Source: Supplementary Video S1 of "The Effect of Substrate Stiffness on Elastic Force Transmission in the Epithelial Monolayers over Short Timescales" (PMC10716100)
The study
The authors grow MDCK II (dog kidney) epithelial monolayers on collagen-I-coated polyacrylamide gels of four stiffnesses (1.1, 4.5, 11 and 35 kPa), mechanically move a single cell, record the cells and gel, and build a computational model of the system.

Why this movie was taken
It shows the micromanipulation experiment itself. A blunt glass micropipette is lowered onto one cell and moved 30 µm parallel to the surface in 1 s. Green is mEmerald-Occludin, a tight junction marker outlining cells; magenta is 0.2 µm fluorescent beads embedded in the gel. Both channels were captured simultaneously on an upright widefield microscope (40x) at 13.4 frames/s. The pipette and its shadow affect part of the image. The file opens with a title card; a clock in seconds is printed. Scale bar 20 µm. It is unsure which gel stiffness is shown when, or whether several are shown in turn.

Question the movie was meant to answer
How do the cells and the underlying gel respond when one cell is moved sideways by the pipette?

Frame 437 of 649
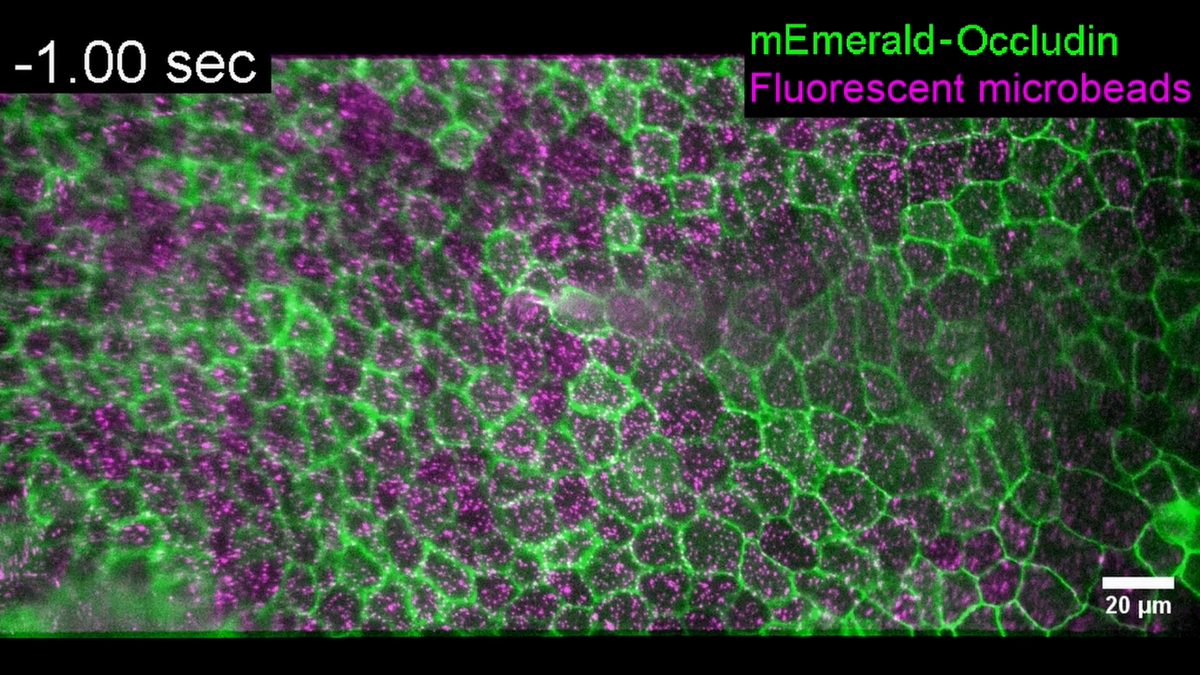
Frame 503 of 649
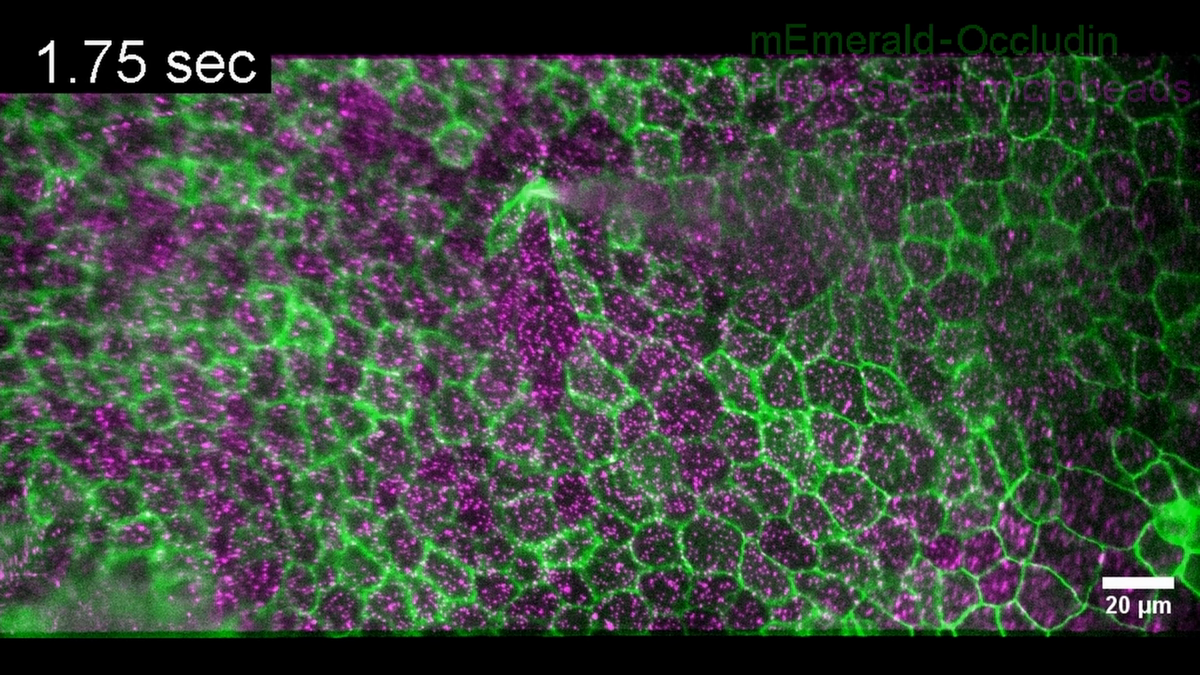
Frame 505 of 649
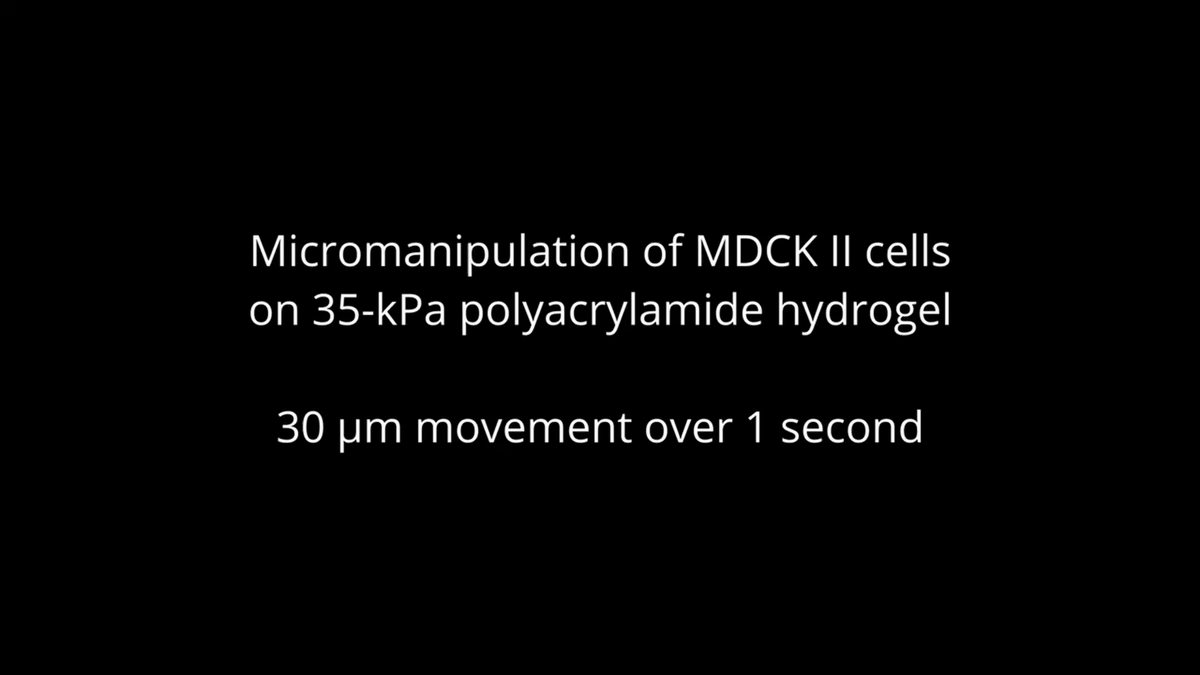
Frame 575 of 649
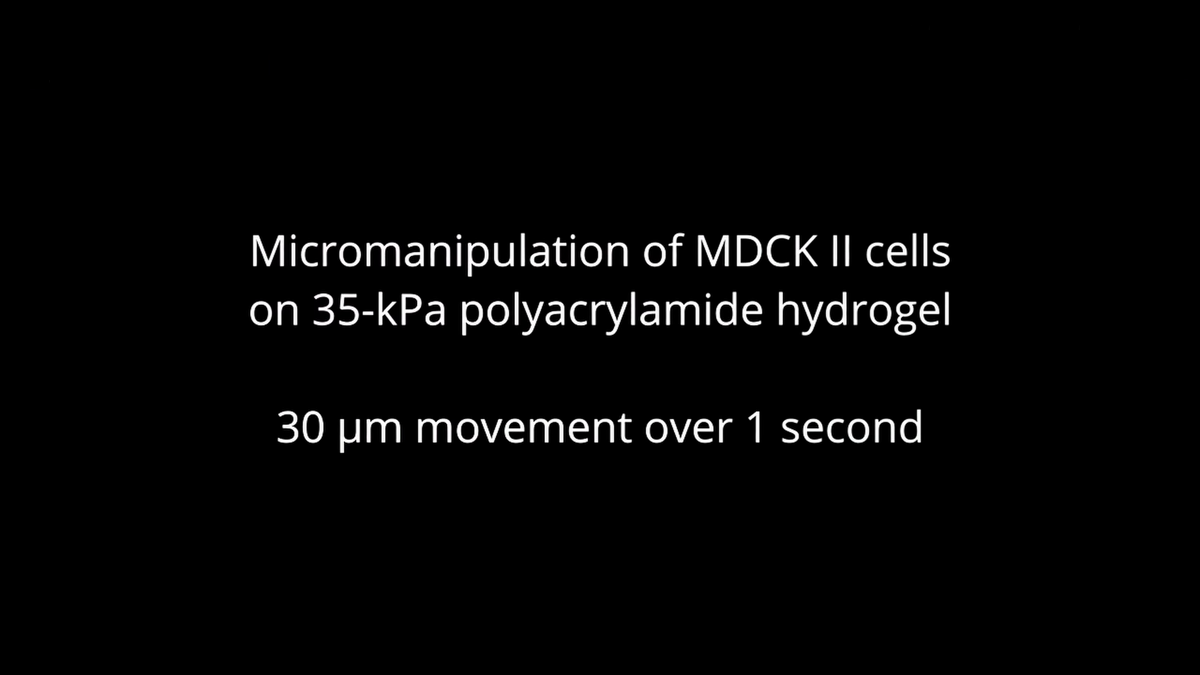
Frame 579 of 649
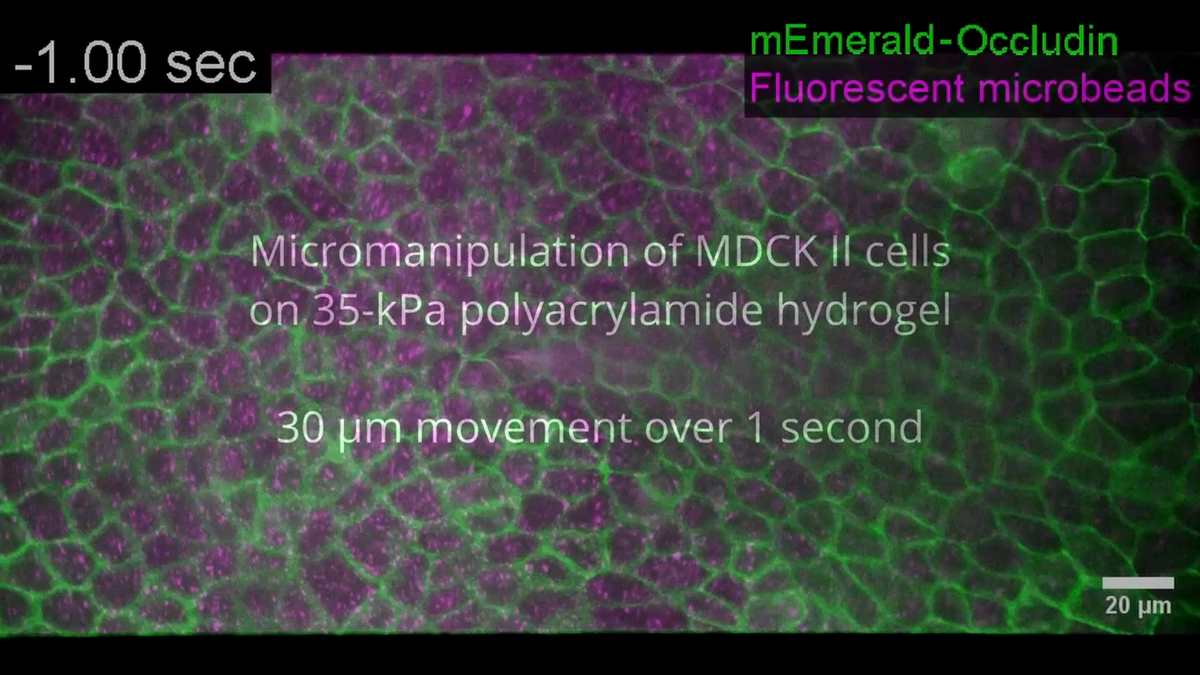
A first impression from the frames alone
On stiff gels the tip crosses about two cell widths, yet cells just beyond its end point hardly move: where do the cells in its path go?. Seen: the tip travels about 30 µm, but cells 10-20 µm ahead of its final position on 11 kPa, and cells well ahead on 35 kPa, shift only about 1 µm. Occludin piles into a bright crumpled crescent at the tip, largest on 35 kPa (frames 630-649). Inference: the cells that lay in the path must be squeezed to a fraction of their length, pleated, pushed under the dragged cell, or overridden as its apical surface slides over them. The crescent could therefore be a small out-of-plane fold, made in about a second, and not only crowded membrane. Glare hides the detail.

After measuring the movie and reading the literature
Cells ahead of the pipette are squashed flat
In one pull on each of two stiff gels, the five cells lying in front of the dragged cell were squeezed shorter within about a second while the gel beneath hardly moved, but the images cannot show whether the tissue also folded or slid over itself.

The deciding tests cannot be run here. There is no side view, no membrane or basal label and no release, so whether the cells in the pipette's path fold, tuck under or recover is untested. What can be measured is what happens to their apical outlines, in one pull per gel.

On 11 kPa, cells 11-20 µm ahead of the final tip move about 0.5 µm. On 35 kPa they move 2.3 µm at 11 µm and 1.2 µm at 20 µm, more than the first reader wrote. The same tracking finds 2.5 µm of motion at 30 µm ahead on 1.1 kPa; pre-pull frames show at most 0.28 µm. The crescent is larger and brighter on 11 kPa than on 35 kPa, against the first reader, although occludin expression is uneven.

The path cells mostly flatten in place. All five measured on the stiff gels shorten. On 35 kPa three cells go from 12.1, 10.4 and 10.4 µm to 10.1, 6.8 and 4.8 µm before the nearer boundaries merge in a bright band (pictures). Only one was followed below half its length. The outermost remains as a lens, 133 to 88 µm². On 11 kPa a pair spanning 25.6 µm ends within 9 µm of the crescent's centre, a figure that overriding could also give. The left flank moves outward by at most about 2 µm.

This is graded, not peculiar to stiff gels. On 1.1 kPa two cells shorten from 8.5 to 6.5 and 9.6 to 6.2 µm, and on 4.5 kPa one goes from 10.7 to 3.1 µm. One pull per gel cannot establish stiffness as the cause.

Beads under the stiff-gel paths move about 1-3 µm, with modest match scores in places. The apical outlines therefore slide far past the gel. By inference, the cells tilt, thicken or come loose. The paper supplies the last piece: detachment near the pipette in 82% of 11 kPa and 100% of 35 kPa pulls, with heavy apico-basal deformation.

A small pleat or a tucked-under last cell remains possible. Stacked bright lines on 35 kPa would suit a pleat, but adjacent flattened cells look the same. Integrated occludin is too noisy to decide, and images 0.25 s apart miss the final collapse.

The other movies are simulations; the model also makes crescents, with a force against overlap. The crescent is visible in Fig. 1b. Cell-by-cell squashing is a detail that the paper does not spell out but its account explains.

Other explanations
1. A small out-of-plane fold or pleat. For: two or three bright curved lines stack at the tip on 35 kPa (frames 635-647), and apical length falls far more than gel length. Against: stacked lens-shaped cells look the same; no depth. About 0.3 that some fold exists; 0 of 2 stiff clips show one unambiguously. It can coexist with flattening.

2. Path cells overridden or tucked under the dragged sheet. For: outlines of the nearest cells vanish in the last steps, and stretched rear cells lie over gel that path cells occupied. Against: on 35 kPa 3 of 3 outlines shrink ahead of the front while resolvable. About 0.3 as a contribution, mainly on 11 kPa.

3. Sideways displacement. Against: left flank at most about 2 µm. About 0.05; right flank unmeasured.

4. Optical artefact. Against: under 0.02% of pixels saturate, the pre-pull noise is at most 0.28 µm, and flattening is visible left of the shaft. For: pipette glare, and the paper's own warning of out-of-focus indentation. About 0.05 for the flattening as a whole, higher for fine lines in the crescent.

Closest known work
Nearest paper opened: PMC10716100, the source itself (read in passages). Same experiment: it reports confined displacement, larger apical and apico-basal deformation and detachment on stiff gels. Left as new: only the cell-by-cell shortening of five path cells, a detail its account already explains.

PMC6398478 (opened in passages): MDCK monolayers in alginate tubes detach from the wall, driven by contraction. Same: a confined MDCK sheet leaving its support. Differs: days, no probe, no crescent.

PMC7619381 (opening of abstract only, not opened): vertex model with cell height free. It would bear on thickening when apical area falls; no experiment of this kind.

Eight searches showed no paper on fast folding ahead of a dragged cell; these match titles and abstracts of open papers only.

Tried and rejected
Long-range template matching fails for green outlines inside the path and its 35 kPa output was cut off; bead motion there was re-measured. Step bead tracking fails inside the 11 kPa path (scores 0.35-0.68), so direct matches are used. Near the soft-gel tip bead tracks also fail and are not used. Watershed areas leaked into the crescent; only one clearly outlined 35 kPa cell is quoted. Integrated green is too noisy to test crowding against folding. A first claim that flattening is a stiff-gel feature was dropped after the soft gels were measured. Depth was not attempted (one widefield plane). Recovery cannot be checked: clips end about 1 s after the pull.

